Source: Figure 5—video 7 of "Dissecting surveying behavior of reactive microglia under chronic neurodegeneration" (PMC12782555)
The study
The authors infect mice with the SSLOW prion strain, cut acute slices of cerebral cortex at different disease stages, and film how microglia and related myeloid cells behave around neurons.

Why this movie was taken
Fixed tissue cannot show how contacts between these cells and neurons change over time, so the authors also loaded live slices with a calcium dye to try to see neuronal cell bodies. The slice is from an infected Cx3cr1/EGFP mouse at the advanced stage. EGFP (green) marks all myeloid cells; Hoechst (blue) stains nuclei and was used to locate neurons; Calbryte-590 (red) reports calcium. The colours are inferred from the dyes. Single panel; one frame every 5 min over 3 h; 10X objective, z-stacks with about 2 µm steps. Scale bar 20 µm. The fixed dashed oval and red arrow were added by the authors; the arrow points to what they identify as a neuron. The file appears to be a screen recording: the player bar and its 0:12.00 readout are not experimental time.

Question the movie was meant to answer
How do the EGFP-positive cells behave around the marked neuron over time, and where is calcium-dye signal seen?

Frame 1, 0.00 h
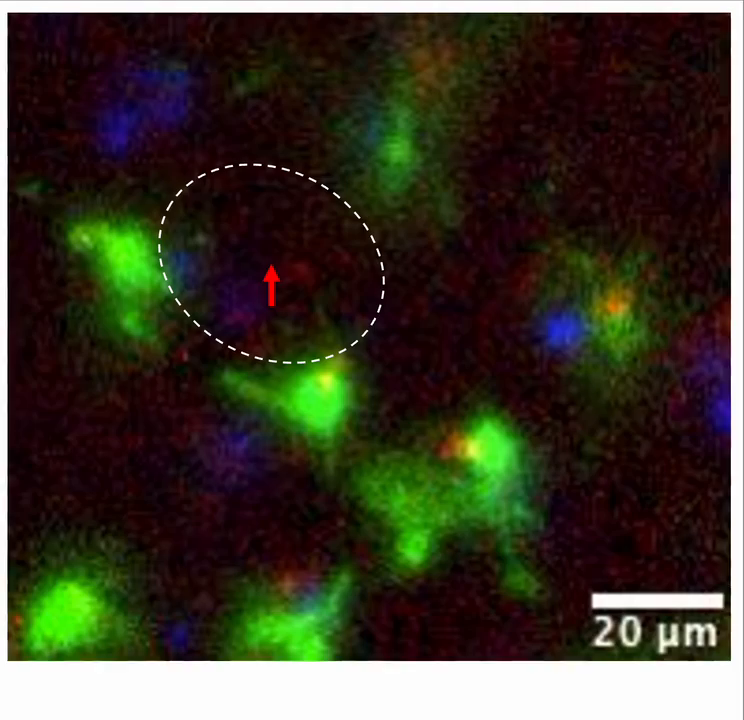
Myeloid cells in this prion-infected cortex, mostly microglia, are in a reactive state around neurons that may be stressed but still present. In healthy cortex, resident microglia hold spaced territories and survey with fine, motile processes, briefly touching neuronal cell bodies while their own somata stay largely in place. Chronic prion disease turns them reactive, and in other work on prion-infected mice they partly wrap neuronal somata. The movie asks whether such contacts are stable or whether whole cells come and go.

Here the EGFP-positive cells have swollen bodies and a few short, thick processes, and several sit close together, though fine branches could go unresolved at 10X. Two flank the marked neuron: one at its side, and one just below with a process extending along its lower border. Neither clearly envelops it, and apparent contact could partly be overlap in depth.

The neuron shows only faint Hoechst and barely any Calbryte above background, so its calcium state cannot be judged. The strongest Calbryte signal instead forms compact spots in or against EGFP-positive cells. These may report myeloid calcium, but dye trapped in lysosomes, engulfed material or autofluorescent lipofuscin could look the same. One frame cannot show movement.

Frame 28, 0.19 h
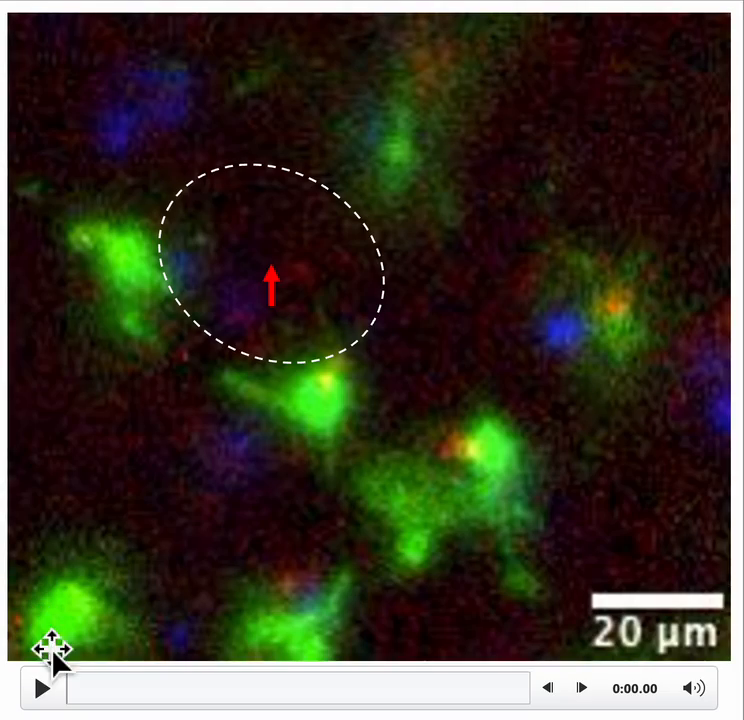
The tissue has not advanced: the recording is still paused on its first time point, with the player at 0:00.00. The labelled 0.19 h is therefore not time the slice lived through. Every EGFP-positive cell keeps the same outline and position, including the two flanking the marked neuron, and the compact Calbryte spots are unchanged.

This stillness cannot be read as stable contact between myeloid cells and the neuron, nor as steady calcium. Microglial processes typically extend and retract over minutes, so a real interval of about 11 minutes could have shown some remodelling, at least in the thicker processes resolvable here. Whether these cells hold their places, probe the neuron or move past it remains open, as does whether the Calbryte spots fluctuate like calcium or travel with the cells like stored material.

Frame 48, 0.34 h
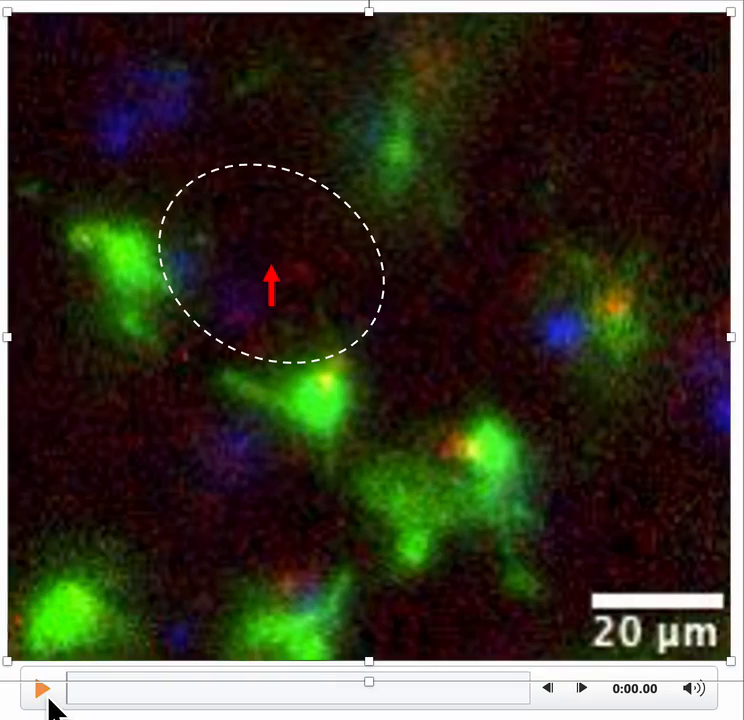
The slice is still at its first time point, with the player at 0:00.00, so neither the myeloid cells nor the neuron has lived through any new time. The EGFP-positive cells, the Hoechst-stained nuclei and the Calbryte spots are all unchanged. This says nothing yet about how long the myeloid cells stay beside the neuron or whether their calcium varies.

The starting arrangement therefore remains the baseline: one myeloid cell at the neuron's side, another just below it with a Calbryte spot on its neuron-facing edge. If these are resident cells holding position, their somata should stay put while their processes reshape. If they are mobile, as reactive microglia can be in other settings, whole cell bodies should shift relative to the nuclei nearby. A Calbryte spot that travels with its cell at steady brightness would favour stored or engulfed material, although 5-min sampling would miss most brief calcium transients.

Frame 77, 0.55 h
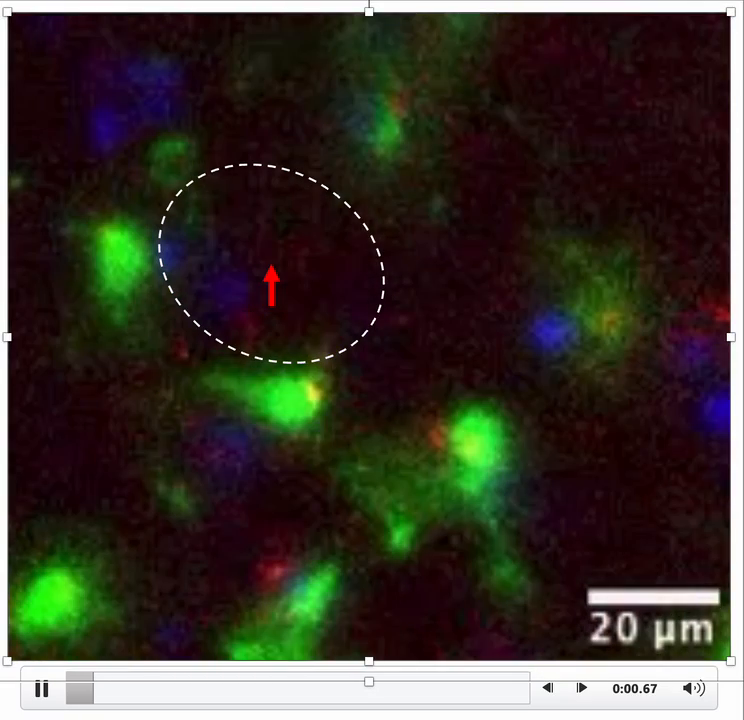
The slice is now living through time: the player has advanced two time points, so about 10 min have passed. The myeloid cells are already remodelling, mostly by reshaping. The cell beside the neuron has drawn in its outer lobe and become more compact. The one below has lost its upward bulge, and its body has slid a few micrometres along the neuron's lower border, slightly farther than the nearby Hoechst nuclei, which share a small slice drift. Such changes probably reflect actin-driven protrusion and retraction, and both cells remain near the neuron.

A hollow EGFP-positive profile has appeared near the neuron's upper edge and persisted across both time points. It may be a cup-like process tip, possibly phagocytic, or part of a cell entering the focal depth.

The lower cell's Calbryte spot persists but now sits at its rear side. Others dim or sharpen, which calcium or focus could explain. The neuron still shows no clear Calbryte rise.

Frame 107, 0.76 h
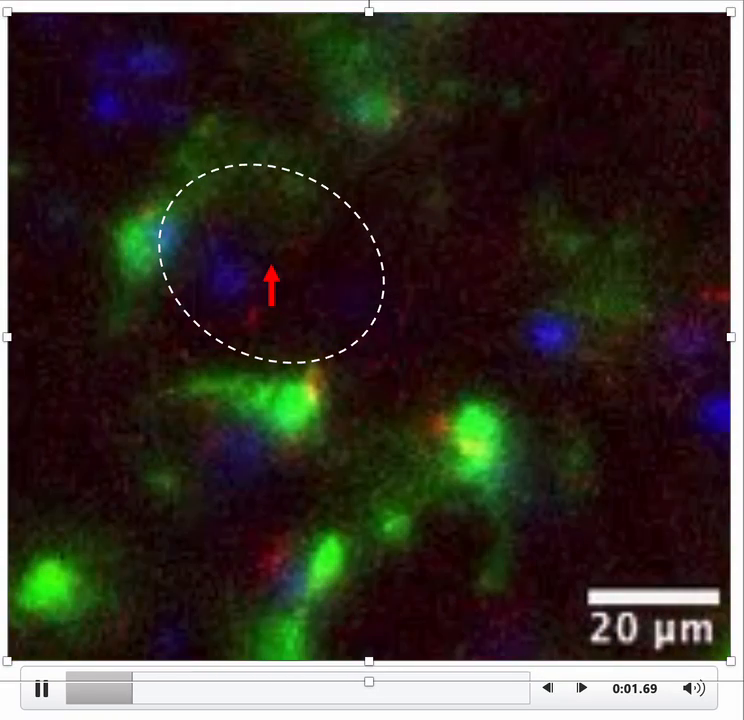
Myeloid cells are closing in on the neuron's borders over about 15 min of slice time (three time points), combining process remodelling with short movements of the cell body. The side cell has shifted about 3 µm toward the neuron while shrinking, so its body now overlaps a Hoechst nucleus at the neuron's margin. That nucleus has itself slid about 3 µm, but along the border, not toward the neuron. The hollow profile at the upper border gave way, at the first new time point, to a faint EGFP arc that has since broadened along this border. The arc may be a thin process spreading over the neuron, or a cell just out of focus, so partial wrapping is plausible but unproven.

The lower cell's body holds its place while its process lengthens and thins along the neuron's lower border. Its Calbryte spot stays at the opposite end, as retained material or a persistent local signal would.

Farther below, an EGFP-positive end advances and leaves a Calbryte spot behind, so that spot probably belongs to another structure. The neuron still shows no clear Calbryte rise.

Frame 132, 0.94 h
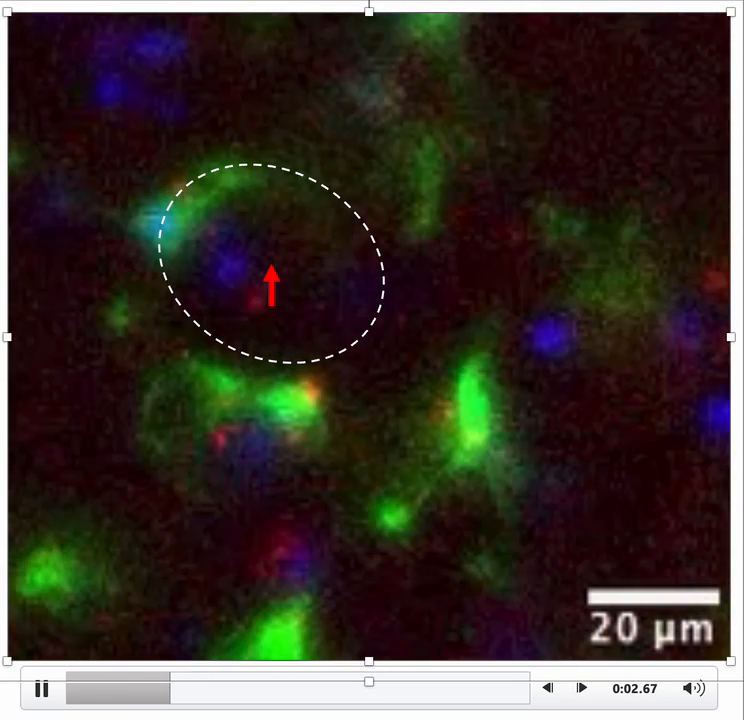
Over three more time points (about 15 min), the side cell redistributes from a compact body into a curved process along the neuron. Its body shrinks and shifts toward the upper border as the EGFP arc there brightens and joins it, so the arc is probably this cell's process. A Hoechst nucleus now overlaps the shrunken body and has shifted slightly with it, so it may be the cell's own nucleus rather than one at the neuron's margin. This strengthens the case for partial wrapping, although depth is unresolved.

The neighbour to the lower right first extends a process, then its body narrows and elongates along that direction, as when cytoplasm follows a leading protrusion. Farther below, another cell withdraws its advanced end by roughly 10 µm within one 5-min step. The Calbryte spot and nucleus beside it stay, supporting a separate structure.

The lower cell's process shortens near a faint hollow EGFP profile, while its Calbryte spot remains at the opposite end. The neuron shows a tiny Calbryte spot but no soma-wide rise.

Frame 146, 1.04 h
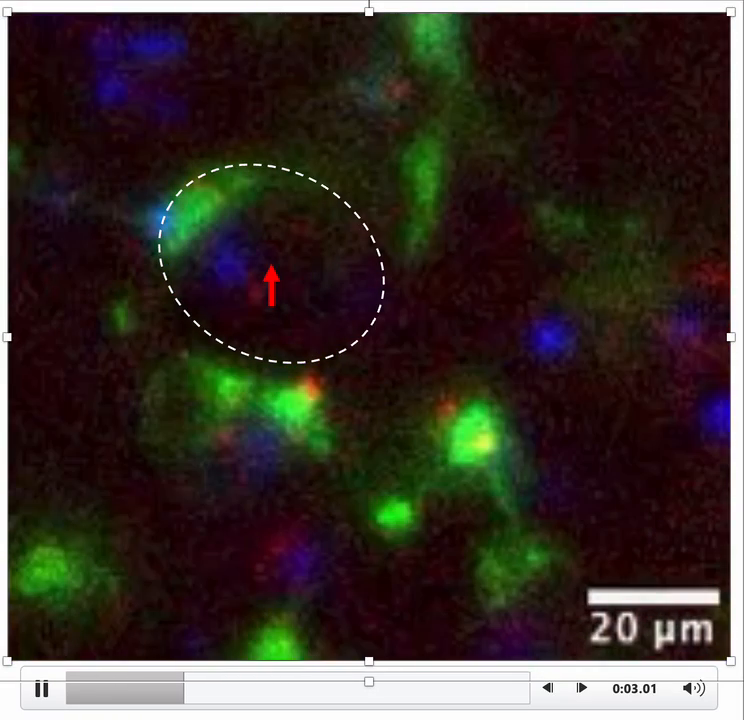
Over one 5-min time point, the myeloid cells redirect their protrusions, extending in some places and withdrawing in others. The lower-right neighbour pulls its upward extension back by roughly 7 µm and rounds up, so my earlier reading of cytoplasm following a leading protrusion looks wrong: this was a short-lived probe. On its opposite side, a thin strand now runs toward an EGFP-positive patch that has brightened sharply. The patch may be its spreading process tip, or another cell entering the focal depth. The Calbryte spot beside the retracted end stays put, so it is probably outside this cell or on a part that did not move.

The side cell concentrates EGFP in a thicker crescent along the neuron's upper border, while the Hoechst nucleus stays behind. That weakens its assignment to this cell, although a trailing nucleus remains possible. Contact persists, but full wrapping does not develop.

The lower cell keeps its Calbryte spot, and above the neuron another process brightens and lengthens downward. The neuron's tiny Calbryte spot fades, with no soma-wide rise.

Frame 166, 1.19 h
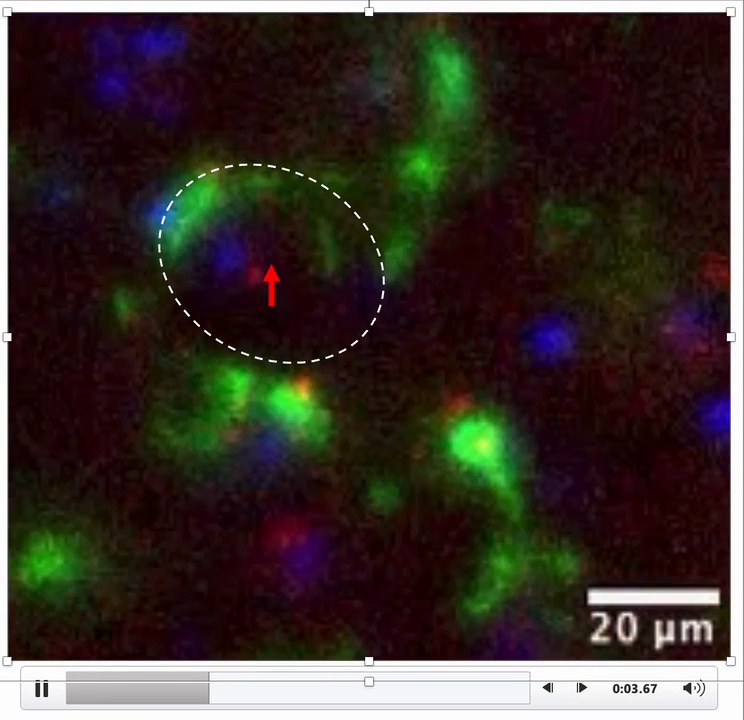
Over about 10 min (two time points), the myeloid cells extend their coverage of the neuron's border mainly by remodelling processes. A faint EGFP strand appears just inside the neuron's far side, then brightens, while the side cell keeps its crescent. The process above first withdraws its lower end, then extends by roughly 10 µm in one 5-min step to reach the right border, as its upper EGFP mass shifts downward. Contact is therefore rebuilt within minutes, and more than one cell may contribute; the lower border stays mostly uncovered.

The lower-right neighbour thickens its strand, and the connected patch resolves into a fork, favouring a branching process directed away from the neuron. Beside the lower cell, the hollow profile brightens into a loop, which could be a phagocytic cup or processes curving around unlabelled tissue.

Two other EGFP-positive profiles fade abruptly, by retraction or by leaving the focal depth. The lower cell's Calbryte spot persists. The neuron's tiny spot returns in nearly the same place, without a soma-wide rise.

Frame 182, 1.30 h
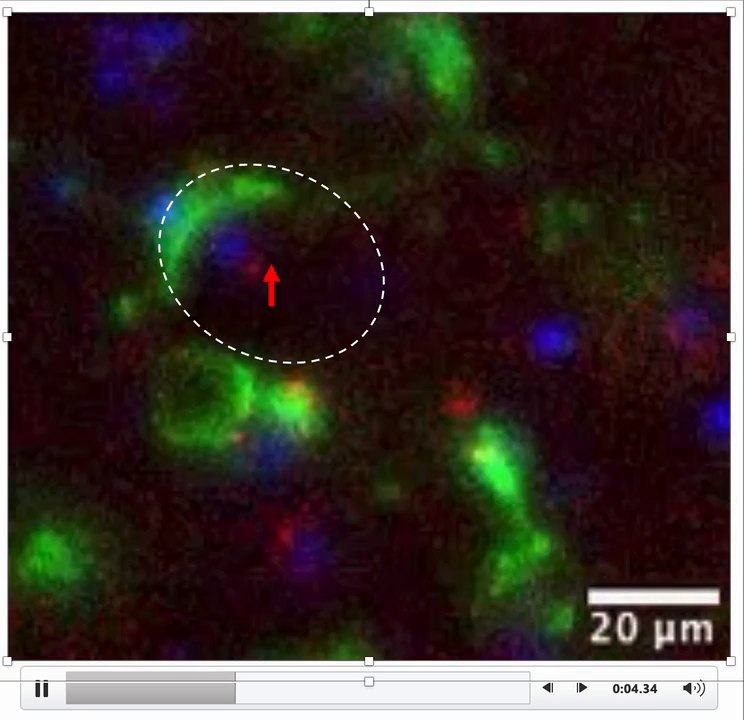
Over about 10 min (two time points), the myeloid cells exchange a broad, multi-cell reach around the neuron for firmer coverage on one side. The far-side strand disappears by the first time point, and the process above pulls back from the right border in two steps, by roughly 20 µm, while its upper EGFP mass remains. That contact was thus a brief probe, though loss of focus could contribute. Meanwhile the side cell's crescent lengthens down the border and brightens along the top, probably as cytoplasm fills an adhering process.

Beside the lower cell, the loop becomes a nearly closed ring about 15 µm across. This size suits wrapping around an unlabelled cell body or large debris, but no Hoechst or Calbryte fills it, so engulfment is unproven.

The lower-right neighbour narrows and shifts a few micrometres along its thickening strand, as in early cell translocation, while its distal branches rearrange. The outer Calbryte spot stays behind across a widening gap, strengthening its assignment outside the cell, whereas a second spot remains within the cell. The neuron shows no soma-wide Calbryte rise.

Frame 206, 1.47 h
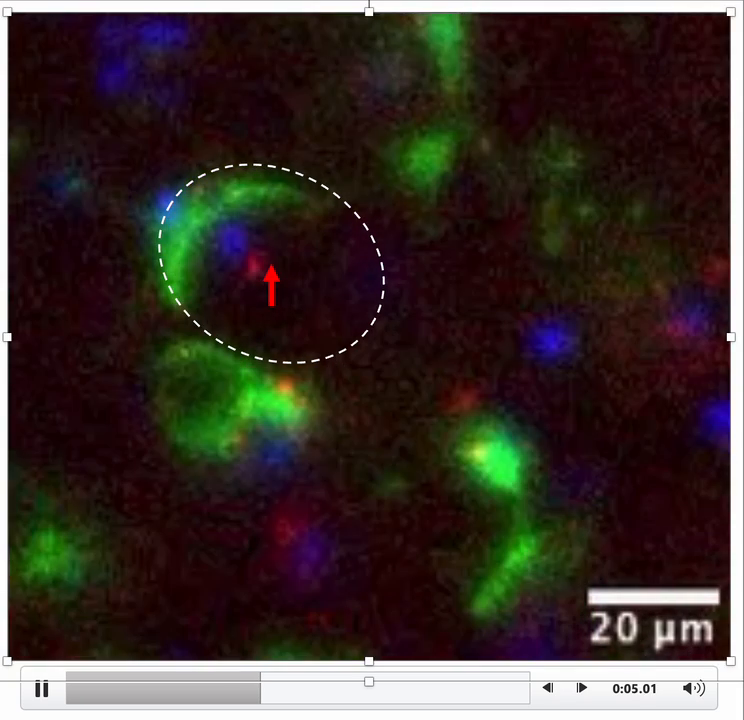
Over about 10 min (two time points), the side cell consolidates its contact with the neuron while neighbouring cells keep re-routing their processes. Its crescent becomes thinner and more continuous, gaining roughly 4 µm at each end, as if cytoplasm were spreading along an adherent surface. The right and lower borders remain mostly uncovered, so wrapping is still partial.

The cell above narrows its main process, shows a faint branch toward the neuron at the first time point, then a compact EGFP swelling about 10 µm wide at the second. Cytoplasm probably flowed into the new branch, though another cell could have entered the focal depth.

The lower cell's body and the ring now merge more smoothly, suggesting that the ring is its own process; its lumen stays unlabelled. The lower-right neighbour rounds up without advancing, so my early-translocation reading looks wrong, while its distal branches become a single rod.

The neuron's tiny Calbryte spot brightens, but its nearby nucleus sharpens too, so focus may contribute; no soma-wide rise follows.

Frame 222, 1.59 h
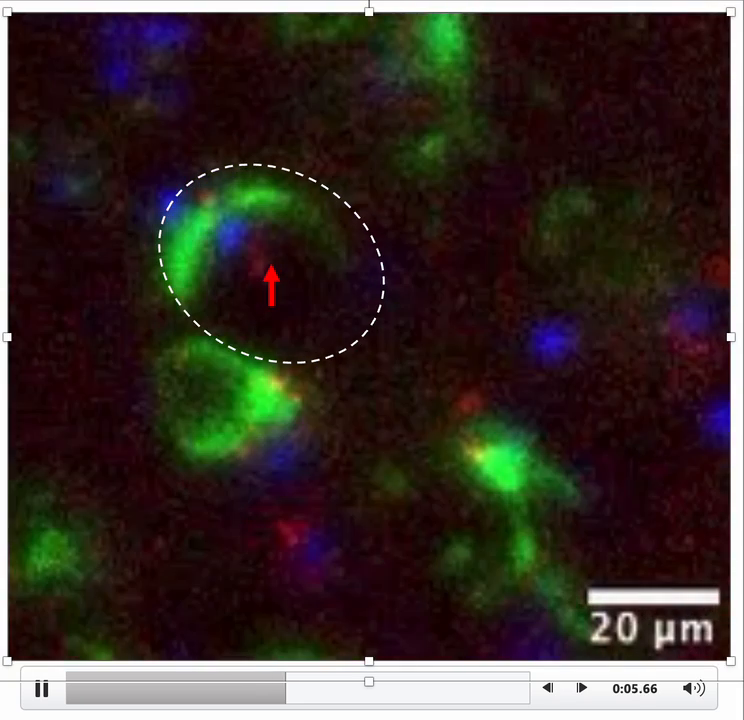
The side cell extends its reach around the neuron. Over about 10 min (two time points), its crescent first thickens along the side and top. At the second time point a faint tip curves roughly 10 µm down toward the far border, as expected of an adherent process spreading over a surface. The crescent narrows at its bend, where a small Calbryte spot emerges, perhaps displaced cargo or local calcium. The lower border remains mostly uncovered.

Other myeloid cells keep their bodies while replacing processes. The cell above loses its compact swelling into fine branches, which then fade, so cytoplasm did not settle there. The lower-right neighbour converts its rod into diverging branches, one swollen at its tip. A bulb-ended side extension brightens, then fades as another appears opposite. Retraction or loss of focus could explain the fading.

The lower cell's ring persists, its lower wall brightening around an unlabelled lumen, which favours a sustained enclosure over a passing probe. The neuron's tiny Calbryte spot dims, with no soma-wide rise.

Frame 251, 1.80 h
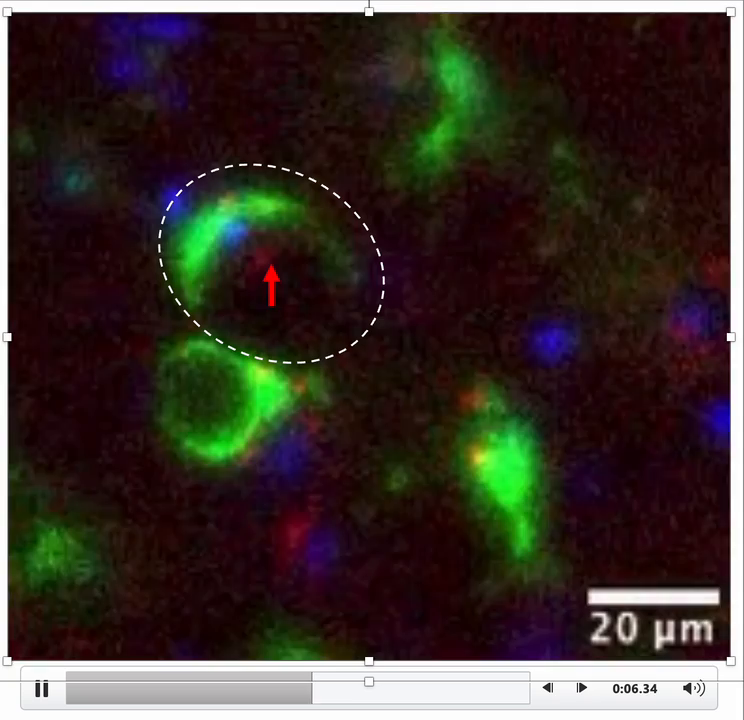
Two kinds of partial enclosure persist over about 10 min (two time points). The side cell's crescent becomes smoother, and its faint tip creeps roughly 4 µm farther down the neuron's far border, so this reach has outlasted the earlier probes. The lower border remains mostly uncovered. The crescent also slides partly off the outer Hoechst nucleus, which had overlapped this cell's body since early on, and spreads across an inner nucleus that began well inside the marked region. Overlap in projection cannot tell whether the inner nucleus belongs to the neuron or to a myeloid cell.

The lower cell's process now forms a thin, nearly continuous ring around a 10-12 µm unlabelled lumen. Sustained wrapping of a cell body or a large phagocytic cup would fit, but neither the target nor its uptake is visible.

The lower-right neighbour replaces its diverging branches with a larger body and one thick, tapering process, probably as cytoplasm flows back from retracting branches. A faint upward extension reaches the outer Calbryte spot, which stays nearly still. The cell above fills the gap to its lower patch, while its main mass shifts several micrometres toward the neuron; body movement or focus could contribute.

The neuron's tiny Calbryte spot brightens, then dims, without a soma-wide rise.

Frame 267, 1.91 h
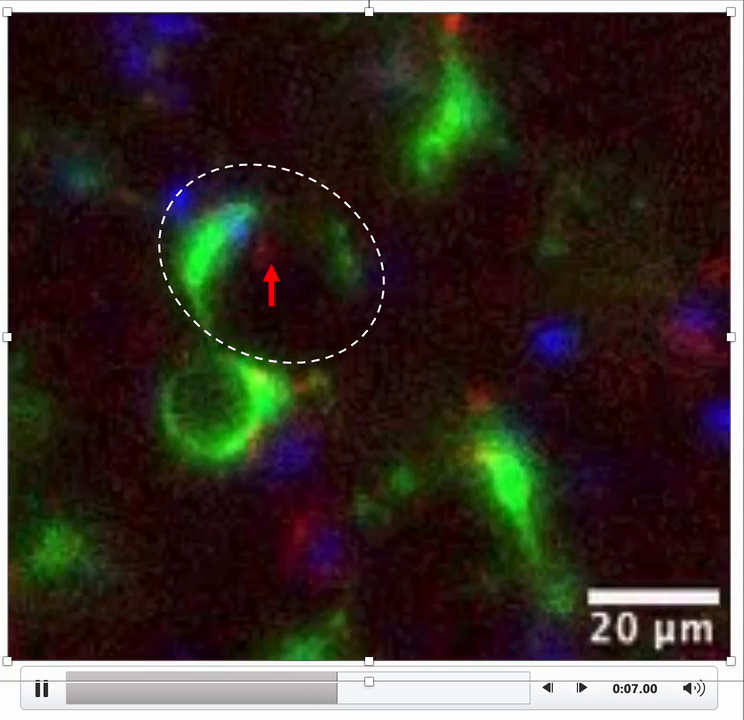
The side cell's reach over the neuron breaks up while contact on both flanks remains. Over about 10 min (two time points), its upper arc first thins, then disappears back by roughly 7 µm. The far-border segment instead brightens, so the bridge may have thinned or left the focal depth, or the segment may belong to another cell; my earlier reading of one continuous process is less secure. EGFP gathers in the side crescent, whose thin lower tail extends toward the ring-bearing cell. The inner Hoechst nucleus lies within the crescent's upper end, whereas the outer nucleus, which overlapped this cell's body early on, is now clear of it. The outer nucleus is therefore less likely to be this cell's own, and the inner one could be the cell's or the neuron's.

The lower ring persists around its unlabelled lumen, though its upper wall dims. The lower-right neighbour narrows and, in the first step, extends its process roughly 10 µm to a swollen tip, probably by moving cytoplasm into it. The cell above compacts toward the neuron, and a Calbryte spot appears at its opposite end.

The neuron's tiny Calbryte spot persists, without a soma-wide rise.

